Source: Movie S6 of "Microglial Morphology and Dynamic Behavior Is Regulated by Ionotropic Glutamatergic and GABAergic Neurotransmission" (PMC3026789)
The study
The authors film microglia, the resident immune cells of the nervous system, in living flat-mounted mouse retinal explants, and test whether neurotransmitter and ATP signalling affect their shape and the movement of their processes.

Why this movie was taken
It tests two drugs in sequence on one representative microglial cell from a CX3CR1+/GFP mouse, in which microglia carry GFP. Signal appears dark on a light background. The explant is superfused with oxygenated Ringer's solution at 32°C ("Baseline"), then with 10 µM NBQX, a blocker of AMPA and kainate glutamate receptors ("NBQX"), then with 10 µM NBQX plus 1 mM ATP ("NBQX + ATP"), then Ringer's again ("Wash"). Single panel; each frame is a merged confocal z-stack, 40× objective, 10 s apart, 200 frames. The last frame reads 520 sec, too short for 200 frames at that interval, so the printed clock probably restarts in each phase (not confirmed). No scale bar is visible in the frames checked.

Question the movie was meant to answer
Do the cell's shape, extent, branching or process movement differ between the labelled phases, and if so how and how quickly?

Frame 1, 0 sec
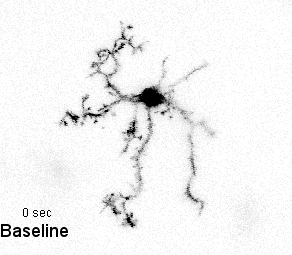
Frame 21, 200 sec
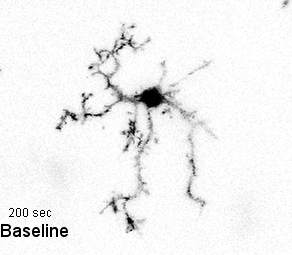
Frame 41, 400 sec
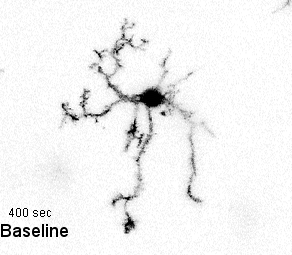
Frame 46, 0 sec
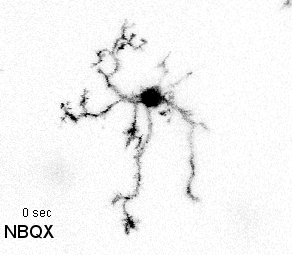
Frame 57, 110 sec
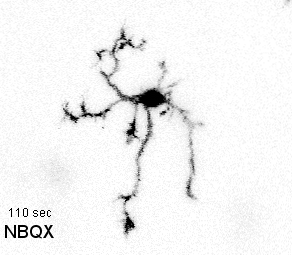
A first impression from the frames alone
Several branches seem to regrow where baseline branches had been. Seen by eye: the upright spur rising from the sideways process in wash (about frames 165-177) stands close to where the baseline upright twig stood before NBQX removed it. Twigs return at the bend above the lowest tuft. The opposite elbow extends a twig under ATP along roughly the path of its lost baseline branch, and the looped arbor raises a new top twig near its former summit. Inference: branch sites may be remembered, by surviving cytoskeletal marks in the trunk, by adhesions or retraction fibres, or by fixed targets such as synapses. The two processes lost from above the soma do not return, so any memory would need a surviving parent trunk.

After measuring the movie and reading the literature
Withdrawn microglial branches leave threads, then partly regrow there
In one retinal microglial cell, a glutamate blocker made most side branches shrink to faint threads along their old paths, and 9 of 12 of those paths refilled after wash-out, but having a thread did not predict which ones came back.

NBQX strips this cell of nearly all its side branches; ATP and then wash bring branches back. The first reader thought several returned to old places and suggested memory.

What speaks against a strong form comes first. Only one cell here shows full loss and recovery. In it 9 of 12 lost branches refilled their old paths and 3 did not. New growth appeared elsewhere, one trunk side is anti-correlated with baseline, the match under ATP is weak, and it declines late in wash. In Movie S1 only 2 of 12 paths brightened before the movie ended.

The return is still real in this cell. Drift is about 3 pixels or less. The spur and top twig come back within about 0-1.6 and 0.3 pixels; bend and elbow match more loosely. Across all five trunks, baseline and wash correlate at 0.57 against a shuffled 95th percentile of 0.23; swapping sides removes it. Curvature and distance to the tip do not explain it.

In between, the branches are not fully removed. Averaged NBQX frames show faint forked threads on old paths, in 9 of 12 segments or 10 of 11 under a second segmentation, and in 7 of 12 in S1, an independent cell. Fluctuating, fading signal argues against codec ghosts. So "removed" should often read "emptied to a thread", and the reader's retraction fibres have direct support as structures.

As the cause of regrowth they do not. Of threaded branches 6 of 9 returned; of those without a clear thread, 3 of 3 did; all three failures, including both processes above the soma, had threads. The top twig's thread faded below detection before regrowth. In favour, the three branches detectable without a break all returned, but that split was made afterwards and late signal may be early regrowth. Sites held in the trunk or by outside targets are at least as likely. That memory needs a surviving trunk is compatible with two failed processes, no more.

The source paper shows this cell in Figure 7B and NBQX alone in Figure 2; neither these nor the passages read mention threads or position. The nearest opened work describes retraction fibres as shape memory in dividing cultured cells; reversible microglial retraction is also known. What remains new is threads on old paths in two retinal microglia and biased return in one. Cutting threads before wash, in many cells, would decide.

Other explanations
1. Sites held in the trunk or by fixed outside targets, threads incidental (about 40%). For: 3 of 3 branches without a clear thread returned, and the match survives control for NBQX-phase signal. Against: nothing direct; no marker imaged.

2. Geometry only (about 12%). Against: curvature correlates 0.08 with baseline and -0.09 with wash; controlling for it changes nothing; side swap abolishes the match. For: bend, elbow and summit are themselves geometric features, so single sites may still be geometric.

3. Chance or selection by eye (about 8%). Against: p=0.0005 for all trunks pooled. For: one cell, new growth elsewhere, one anti-correlated side, S1 hardly regrows.

4. Artefact of drift, codec or focus (about 5%). Against: drift about 3 px or less; pixels on the spur, bend and top thread regions repeat less often than background (0.10-0.16 against 0.27-0.38, frames 81-93); threads fade and shift. For: dim or deep branches, such as the elbow, could hide threads, so absence of a thread is uncertain.

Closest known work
Nearest opened paper for the idea: PMC7614879 (opened by keyword). It states that retraction fibres carry a memory of cell shape along which daughter cells respread. Same: thin fibres left on retraction, and reoccupation of the old footprint. Differs: dividing cells in culture.

Nearest opened paper for the cell: PMC5783715 (opened by keyword). Microglia retract processes rapidly and reversibly on depolarisation. No thread or return to site in the passages returned.

PMC3026789 (source, opened): same cell and reversibility, no positions or threads in what was read.

PMC7521479, PMC2970556 and PMC4717304: seen in search only. A remembered paper on cAMP-regulated microglial filopodia was not found, so it could not be compared.

Left as new: threads on old branch paths after NBQX in two retinal microglia, and above-shuffle return to old sites in one.

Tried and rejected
Drift, codec ghosting and bend preference do not account for the match. Thread presence as predictor of return failed (S6 6 of 9 against 3 of 3; S1 2 of 7 against 0 of 5). Return under ATP is weak and vanishes after NBQX-phase control. Threads after ordinary loss are few and mixed: S6 baseline 1 of 2 z>4, S6 late wash 0 of 3, S3 baseline 1 of 2, S3 wash 1 of 4, S5 wash 0 of 1, so whether threads are special to NBQX is open. Not run, because the 40 calls are spent: the shuffle test in S1, a null for each dropped trunk, and a test of new against old sites matched for thread signal. Four searches on return to site or threads in microglia found no match in titles and openings.

